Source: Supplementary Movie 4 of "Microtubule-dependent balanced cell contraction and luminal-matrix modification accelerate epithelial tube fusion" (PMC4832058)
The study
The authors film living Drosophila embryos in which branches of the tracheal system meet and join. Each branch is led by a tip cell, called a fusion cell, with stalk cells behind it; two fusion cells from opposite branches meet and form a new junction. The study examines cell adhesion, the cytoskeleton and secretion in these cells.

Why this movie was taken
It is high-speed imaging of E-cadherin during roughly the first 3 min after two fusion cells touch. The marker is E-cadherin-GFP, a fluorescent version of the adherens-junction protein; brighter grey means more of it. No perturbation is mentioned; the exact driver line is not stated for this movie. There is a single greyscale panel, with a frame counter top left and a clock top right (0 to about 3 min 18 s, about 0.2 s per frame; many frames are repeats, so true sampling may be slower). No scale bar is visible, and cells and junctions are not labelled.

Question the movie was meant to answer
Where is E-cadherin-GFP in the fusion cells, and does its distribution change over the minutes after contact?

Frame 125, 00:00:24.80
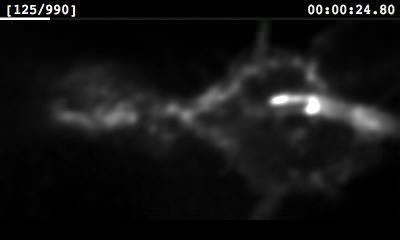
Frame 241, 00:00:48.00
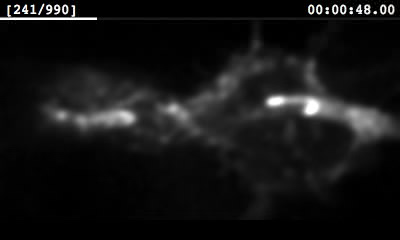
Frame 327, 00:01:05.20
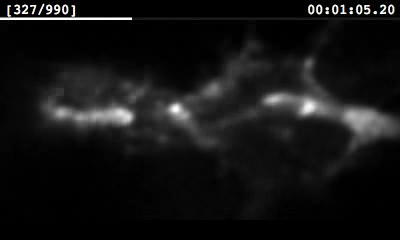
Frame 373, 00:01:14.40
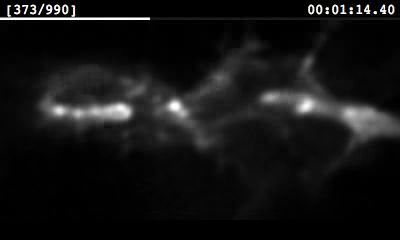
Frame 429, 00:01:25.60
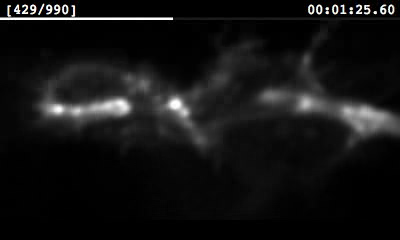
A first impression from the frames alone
One of several contact puncta outgrows the rest and becomes the lasting adhesion site. Seen: several faint puncta of similar strength lie between the cells at 0:00. From about 0:40 one stands out, and by 1:05–1:25 it is much brighter than its neighbours, at one end of the visible interface. It stays there to the end while other beads fade, merge or return. Established: cadherin binding across membranes and actin coupling can reinforce an existing cluster. Inference: the new junction may start by a winner-take-all selection of one nucleus, not by even accumulation along the interface. The partner comes into focus during part of the rise, but the spot keeps growing after the partner's bar levels off.

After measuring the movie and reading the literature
Bright contact spot grows; selection among spots unproven
When two fly tracheal tip cells met in this one filmed event, one E-cadherin spot grew far brighter than its neighbours, but the cell beside it was coming into focus at the same time and a second film shows two spots lasting and drawing together, so competition with a single winner is not shown.

When two tracheal fusion cells touch, a new junction must be built from scattered E-cadherin. The first reader saw several similar puncta, one of which grew and lasted, and suggested winner-take-all selection.

The decisive tests are missing: this event has no visible z data, the spot clips after about 67 s, and nothing was perturbed at this speed. Competition and merging are therefore untested.

In this single event the dominant spot is real. Punctum A rises from 83 at 16 s to 222 at 60 s; neighbour B from 104 to 148; two fainter puncta do not keep up. A overtakes B for good at 33.6 s. But the starting puncta were not alike: A and B were about twice as bright as D and E, B led, and A and B first rose together.

Evidence on what follows is mixed. For a single growing spot: fits leaving out clipped pixels have A more than doubling between 29 and 108 s while B stays flat, although these are indicative only. For convergence: A and B close from 16.6 to 10.8 px by one minute and the signal is one blob by about 2:48. Against steady convergence: their distance reopens to 13-14 px at 86-108 s.

Focus is a serious confound. For 65 s A follows the left cell's bar (r = 0.95), and from 16 to 52 s their ratio has no trend; it rises only from 52 to 64 s. The right cell dims while the left side sharpens. Later the saturated contact area grows as the left bar dims, so some growth is probably real.

Other films do not show a winner (0 of 2). In Movie 10 two puncta persist, swap rank, both brighten and approach each other, though the cells also shorten and peaks were not linked as tracks. Movie 13 control shows one spot from the start. Movies 12 and 7 could not test it.

The paper already presents the main event. Fig. 2f shows this movie with an arrow on the brightening contact, and Fig. 2a plots the rise. The Movie 7 legend notes that with myosin blocked the marker is not concentrated into a spot. Several puncta are not discussed; its arrow seems to mark B at 0:00 and A at 1:01, an inference. Elsewhere, catenin clusters at young contacts can coalesce, and vessel junctions begin as spots.

My judgement: unequal addition to neighbouring puncta that end in one site, with a focus contribution (0.55); selection of one nucleus (0.2); focus alone (0.2). Interest is low: the firm part is published and the new part rests on one confounded event.

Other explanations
1. Selection of one nucleus (winner-take-all), about 0.2. For: A/B from 0.80 to 1.51; fitted A more than doubles while B stays flat; D fades, E does not grow. Against: B does not lose signal; A and B first rise together; D and E were dimmer from the start and may not be contacts; in Movie 10, 1 of 1 event, both puncta persist and swap rank. Not excluded for this event.

2. Focus change alone, about 0.2 (as a contributor to the first minute about 0.85). For: r = 0.95 with the left bar, A/left bar flat from 16 to 52 s, right cell dimming. Against: B does not dim with the right cell; A/left bar rises from 52 to 64 s; late growth as the left bar falls; the paper's measurements at C.

3. Even accumulation along the interface, about 0.05. Against: the lower beads stay far dimmer than A, and A outgrows B. Not testable out of plane.

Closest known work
Nearest: PMC4832058 (opened; source). Same: growth of one site C in this very movie, and concentration of junction marker into a spot depending on myosin. Left as new: only the observation that C at 0:00 and at 1:01 resolves into two puncta that gain unequally, in one event.

PMC12783686 (opened, passages). Beta-catenin clusters appear within minutes of first contact; cortical clusters occasionally coalesce; the contact then expands. Differs: cultured cells, contact elongates.

PMC8380458 (opened, passages). Zebrafish vessel anastomosis: filopodial contact forms a junctional spot, then a ring. Differs: VE-cadherin, later step.

PMC6242933 (opened, passages). With Wnt inhibited, brain vessel tip cells show many small adhesion spots and multiple contact sites. Differs: no tracking of which spot lasts.

PMC6119192 (opened, passages). A new endothelial junction forms ahead and merges with the older one. Differs: junction elongation by lamellipodia.

Eight searches gave no paper tracking competing puncta in tracheal fusion; the search covers open PMC titles and abstracts only.

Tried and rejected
Nearest-peak tracking of four puncta: good for A and B to about 65 s; B lost as a shoulder from 65 to 81 s; D mostly lost after 80 s. Two-Gaussian fits without clipped pixels: early B too wide, B slides to lower beads after about 150 s; integrated values between 29 and 108 s kept as indicative only. Movie 12 has only 5 dim frames. A green-minus-magenta view of Movie 13 was dominated by amnioserosa signal and cropped near the contact. The first crossing-time script failed because the tracks merge late; rerun on the first 70 s. My first draft called the early approach of A and B convergence without giving the later reopening or B's flat fitted signal; both are now reported.

